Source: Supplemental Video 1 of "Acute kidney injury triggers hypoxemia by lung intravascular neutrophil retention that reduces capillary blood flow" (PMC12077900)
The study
The authors injure both kidneys of mice by 20 min of ischemia followed by reperfusion, without directly injuring the lung, and study how immune cells and blood flow in the lung respond, and whether this affects blood oxygen.

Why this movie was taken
It is the uninjured control, filmed about 2 h after sham surgery (same operation, no clamping of the kidney vessels), for comparison with lungs after kidney injury. It is intravital two-photon imaging of the exposed lung of a living, anaesthetised, ventilated Ccr2-gfp/+ mouse. Green: CCR2+ classical monocytes (GFP). Red: neutrophils, labelled by injected anti-Ly6G antibody. White: injected 1 µm beads, used to assess blood flow. Purple: quantum dots in the blood, marking the lung capillary circulation. Single panel. The printed clock (min:s.ms) runs from 0:00.000 to 0:25.243. The stated video rate is 300 ms, but the file has 250 frames, about 0.1 s of clock time each; the reason is unclear. Scale bar 100 µm.

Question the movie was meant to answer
In a lung without prior kidney injury, how many neutrophils, monocytes and beads are seen, how do they move, and where do neutrophils lie relative to monocytes?

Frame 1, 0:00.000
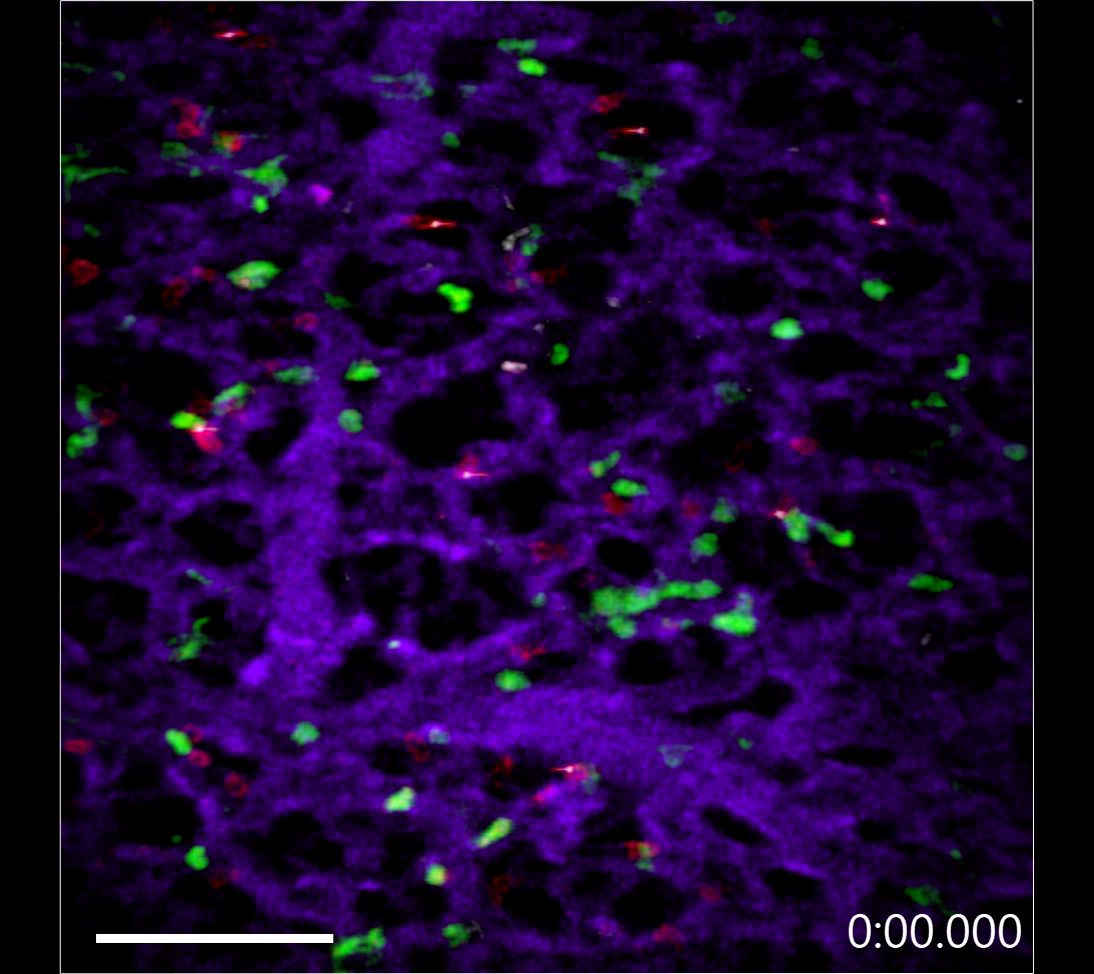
The lung here does two jobs in the same space: it exchanges gas and it holds a reserve of leukocytes. Blood leaves small arterioles, spreads through a capillary mesh wrapped around each alveolus, and drains into venules. The quantum-dot-filled plasma outlines this mesh around dark alveolar airspaces, and two broader plasma-filled bands are probably an arteriole or venule. In lungs generally, many capillary segments are narrower than a leukocyte, so neutrophils must deform to pass. Some pause there, forming a marginated pool even in health.

The experiment asks whether injury to a distant kidney changes this traffic and perfusion. This sham lung sets the baseline, with beads reporting whether flow is open.

At this moment the capillary bed is broadly filled with plasma. CCR2+ monocytes are already numerous, mostly as single, rounded or elongated cells, with one merged group near the centre. A few ragged, branched GFP+ cells may be CCR2+ interstitial cells. Ly6G+ neutrophils are scattered and mostly dimmer, many alone and some touching monocytes, with no large neutrophil clusters. Such contacts could be chance or overlap in depth. Small bright points, some streaked, are probably beads, though some coincide with Ly6G signal. One frame cannot separate flowing from arrested cells.

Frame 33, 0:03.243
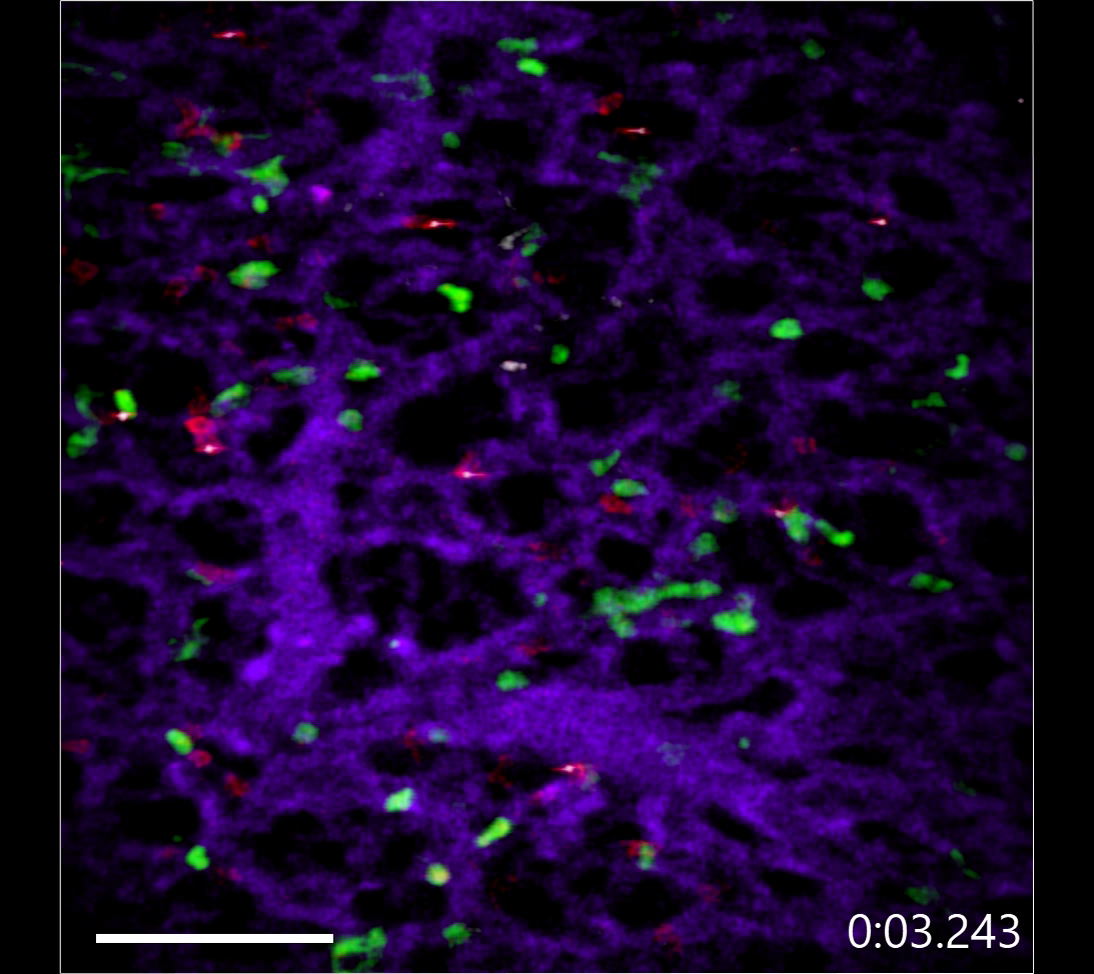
Blood flow is moving a few leukocytes along in steps while most stay lodged, which fits a marginated pool in a perfused lung. Beside an alveolus, a CCR2+ monocyte touching a neutrophil slides only a few micrometres for 1.4 s, then jumps about 10 µm within 0.2 s and shifts again from 2.5 s, about 25 µm in all, with a bead-like point at its rear. In the same 0.2 s a second, bead-bearing Ly6G+ body arrives and the resident neutrophil is nudged aside, so a pressure pulse or the newcomer probably freed the monocyte. Crawling leukocytes cover only micrometres per minute.

Next to a branched GFP+ cell, another neutrophil arrives near 1.5 s beside a small rounded GFP+ cell, then moves about 20 µm within 0.2 s near 2.2 s and about 30 µm in all. A third leaves the side of a broad vessel from 2.7 s and enters a capillary beneath an alveolus. Most other monocytes and neutrophils, including the merged group, keep their places.

Several bright points stay fixed on Ly6G signal while their streaks come and go, so the streaks do not show flow. These beads may be bound to or engulfed by neutrophils.

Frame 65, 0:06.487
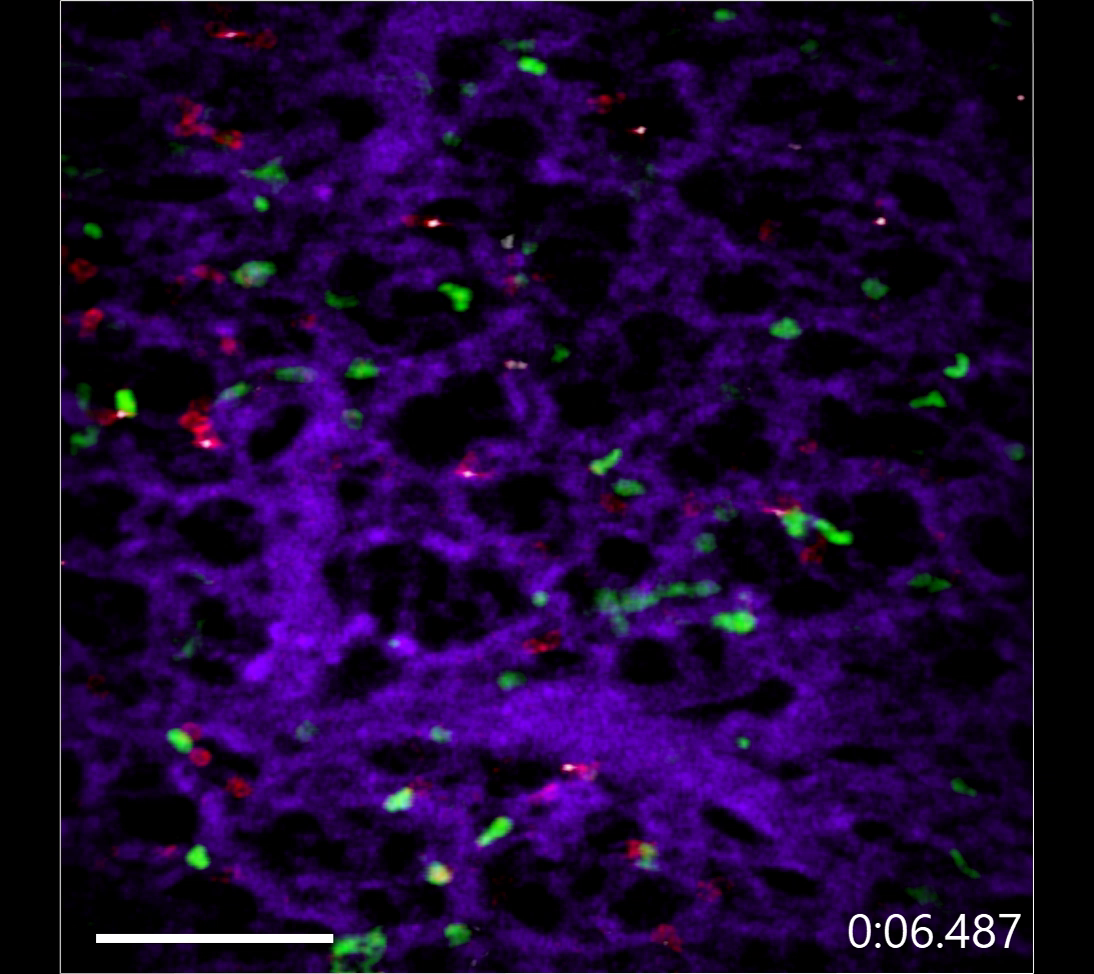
Blood flow carries several leukocytes through the capillaries while most of the pool stays lodged. The neutrophil that left the broad vessel rounds two alveoli, covering about 75 µm by 4.4 s, partly at over 100 µm/s, then pauses and is lost from view. Another moves about 75 µm in steps past two resting neutrophils, changing shape, and lodges beside an alveolus from 5.0 s. A small GFP+ cell, probably a monocyte, travels about 40 µm in 0.4 s, halts beside a bead-bearing neutrophil from 4.7 to 5.2 s and is then gone. The neutrophil from near the branched cell drifts about 35 µm farther, to the edge of the field.

Cyclic tissue motion is a separate effect. The merged GFP+ group dims and returns in place in nearly alternate images, roughly every 0.2 s on the printed clock. GFP signal beside one bead-bearing neutrophil follows it while the Ly6G signal does not, so that pair probably lies at different depths. The rate suits a heartbeat (236–284 per minute in anaesthetised mice, PMC8222234); ventilation (120 per minute in a similar preparation, PMC8026186) would fit better if images are really 300 ms apart, which would also make all speeds here about threefold lower, still too fast for crawling.

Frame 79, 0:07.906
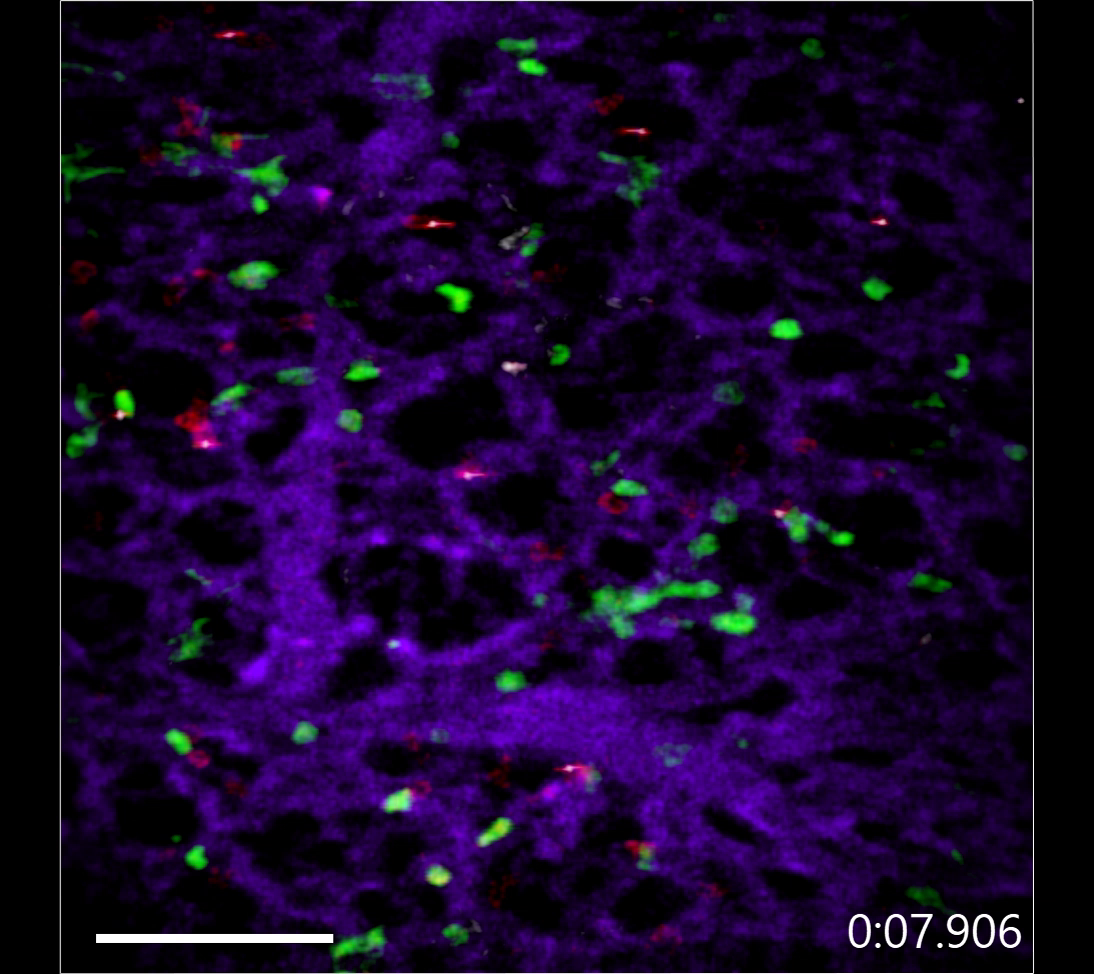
Blood flow moves one neutrophil on in a step while the pool around it stays lodged. A ring-like Ly6G+ cell appears at 7.1 s between a branched GFP+ cell and a resting neutrophil and holds that site, in both tissue layers, until 7.7 s. By 7.8 s it has gone and a similar cell lies about 35 µm away, shifting slightly by 7.9 s. If this is one cell, only flow could move it that fast; a brief stop fits wedging or weak adhesion.

Cyclic tissue motion keeps swapping layers in nearly alternate images. The merged GFP+ group brightens and dims in place. Two monocytes along the broad vessel change in opposite phase, one brightening as its neighbour fades, which argues against a general rise in GFP.

One of the two layers contains more irregular, branched GFP+ cells, probably interstitial macrophages or monocyte-derived cells, so not every GFP+ cell is a circulating monocyte. Thin, curved wisps in the bead channel strengthen with them; these may be collagen, giving second-harmonic signal, rather than flowing beads.

A faint GFP+ cell over the broad vessel also keeps its place, so it probably lies at the wall or in an overlying capillary.

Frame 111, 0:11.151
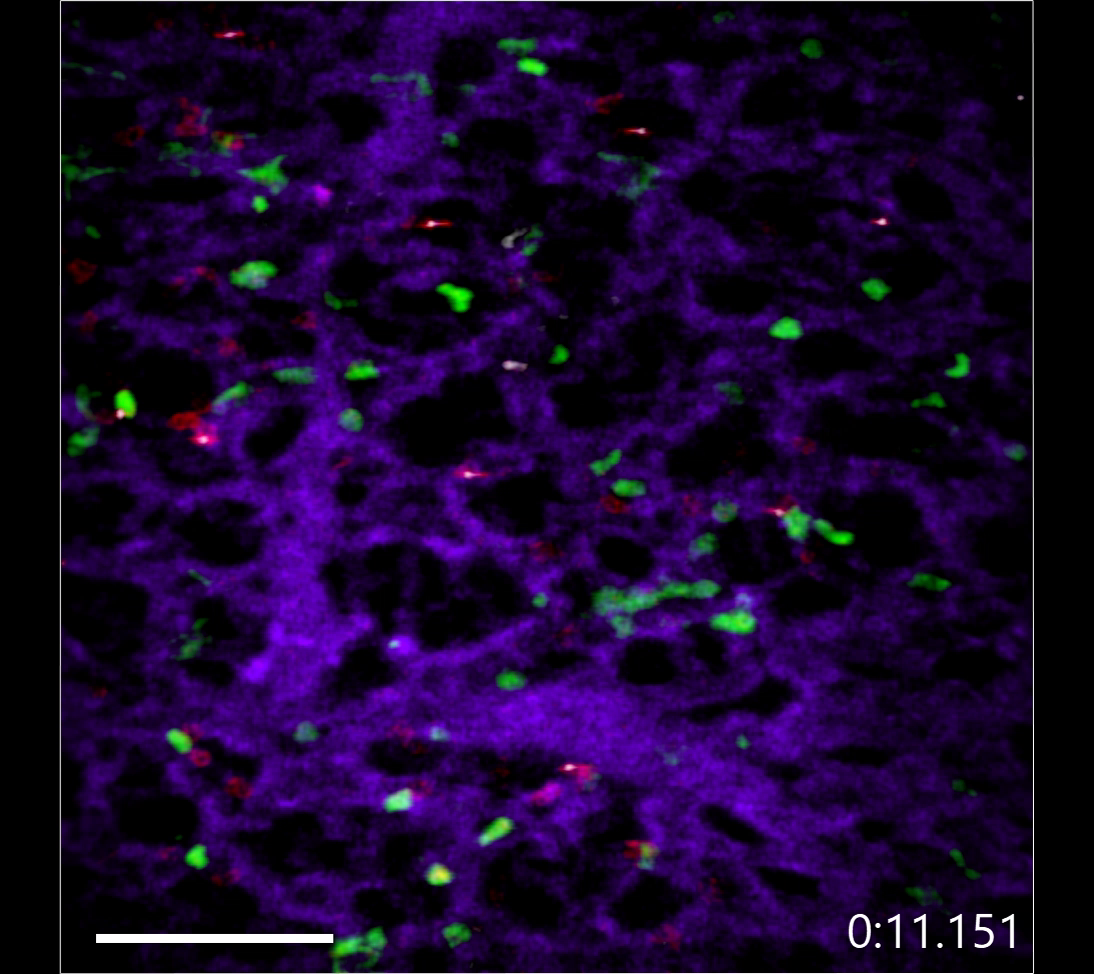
Capillary flow carries a neutrophil out of the tapering end of a broad vessel while most visible leukocytes stay lodged. Between 9.9 and 10.1 s the Ly6G+ cell moves about 40 µm, roughly 200 µm/s on the printed clock, and one image catches it at three points along the way. It then slows beside an alveolus, drifts about 10 µm and fades by about 11 s. This is the second neutrophil seen leaving that vessel for smaller ones, which suggests that it is an arteriole. The neutrophil that stepped near 7.8 s creeps about 10 µm and then rests, and no cluster grows.

Cyclic motion still alternates tissue layers from image to image. As one layer gives way to the other, the merged GFP+ group loses much of its lower lobe while its long arm persists, so its parts probably span several depths, and it could include a branched interstitial cell. The faint GFP+ cell over the broad vessel dims in the same phase, and so does the GFP+ edge beside a bead-bearing neutrophil, whose Ly6G signal stays; both fit overlap in depth.

Bead-like points on neutrophils hold position. They are probably retained beads; free beads could cross between images, so their stillness does not mean that capillary flow has stopped.

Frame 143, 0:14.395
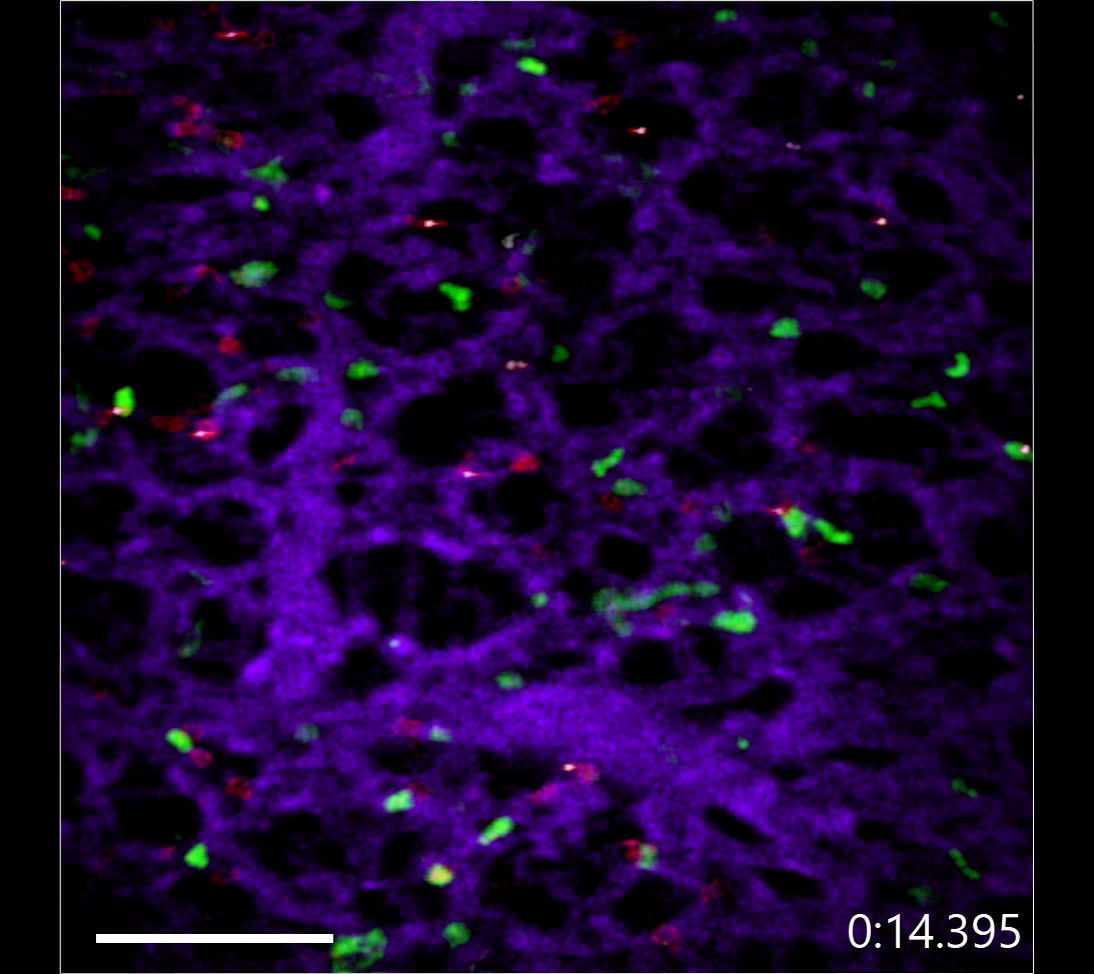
A neutrophil squeezes into a capillary beside an alveolus in this sham lung and lodges there. From about 11.5 s a thin Ly6G+ body edges out from beside a bead-bearing neutrophil; it thickens and settles about 25 µm from it, advancing only several micrometres in over 2 s. It grows stronger in both tissue layers and was absent from both at 11.2 s, so cyclic motion alone explains it poorly. Slow emergence fits a deformed cell pressed through a narrow segment rather than delivery at free-flow speed, although entry from another depth is possible.

A second neutrophil does travel at flow speed. Near 13.3 s it passes the small rounded GFP+ cell by the branched cell, moves about 45 µm within 0.2 s, jumps another 20 µm after a brief pause, and is leaving the field by 14.4 s. It follows much the same path as the neutrophil that began there near 1.5 s, so flow seems to favour certain capillaries.

At the edge of the field a bead-like point reaches a GFP+ cell near 14.0 s and stays on it, so monocytes may also carry or trap beads; overlap remains possible. Most other leukocytes stay put and no cluster builds.

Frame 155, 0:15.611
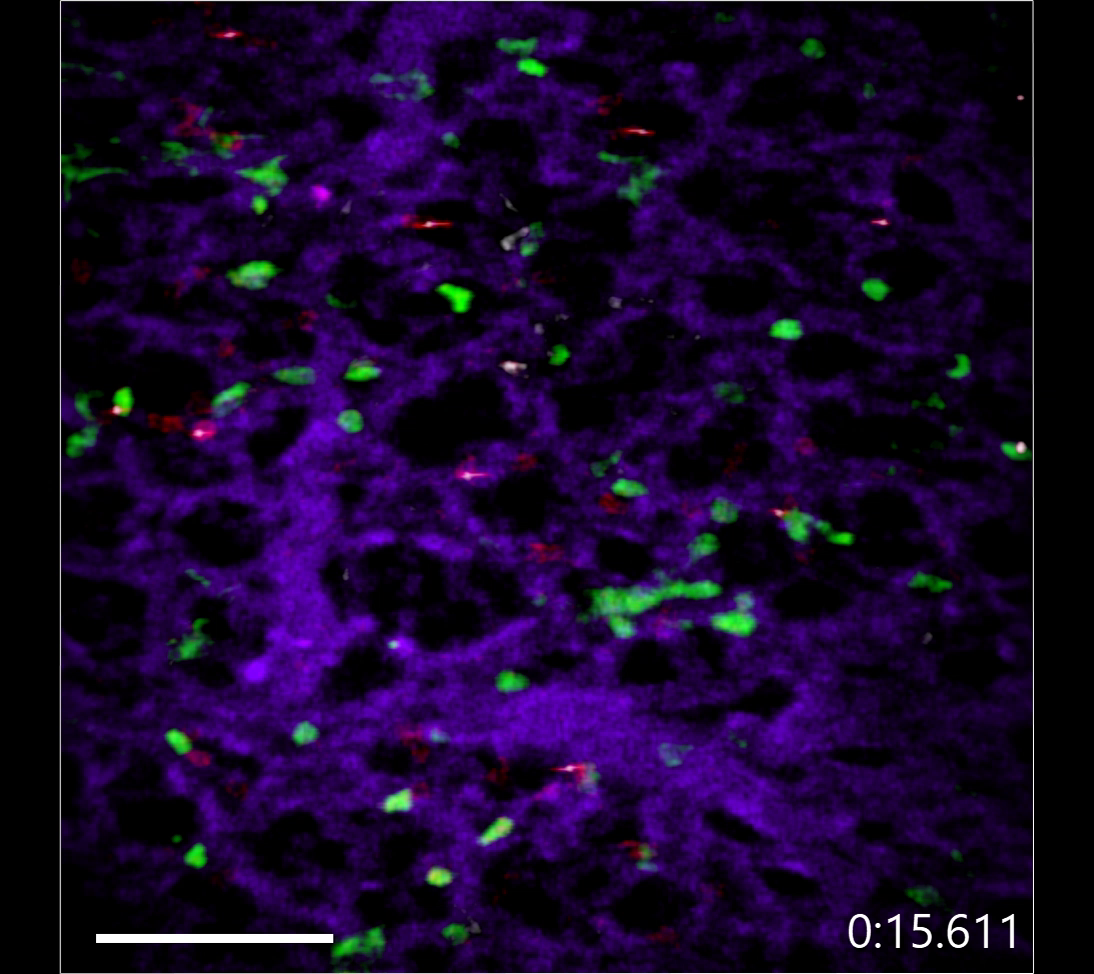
The lung holds its leukocyte pool in place over this 1.2 s, with no clear new arrival. The neutrophil that squeezed in beside an alveolus keeps its site: its signal weakens when the merged GFP+ group strengthens and returns as the group dims, cycle after cycle, so it leaves the focal layer rather than its capillary. Its persistence through several cycles supports a lodged cell. Another Ly6G+ cell beside a neighbouring alveolus is clearer in some images than others, again without moving. The fast neutrophil has left the field.

Branched GFP+ cells and collagen-like wisps strengthen with the merged group, as does the faint cell over the broad vessel, while several monocytes elsewhere fade in place. This coordinated, repeating exchange is hard to explain by recruitment and fits tissue moving with each heartbeat or breath.

GFP signal also comes and goes beside a stationary bead-bearing neutrophil whose own Ly6G signal does not follow the cycle. Their repeated proximity fits neighbours at different depths, but does not show binding. Other retained bead-like points, including the one on the GFP+ cell at the edge of the field, also stay put, and plasma still fills the bed.

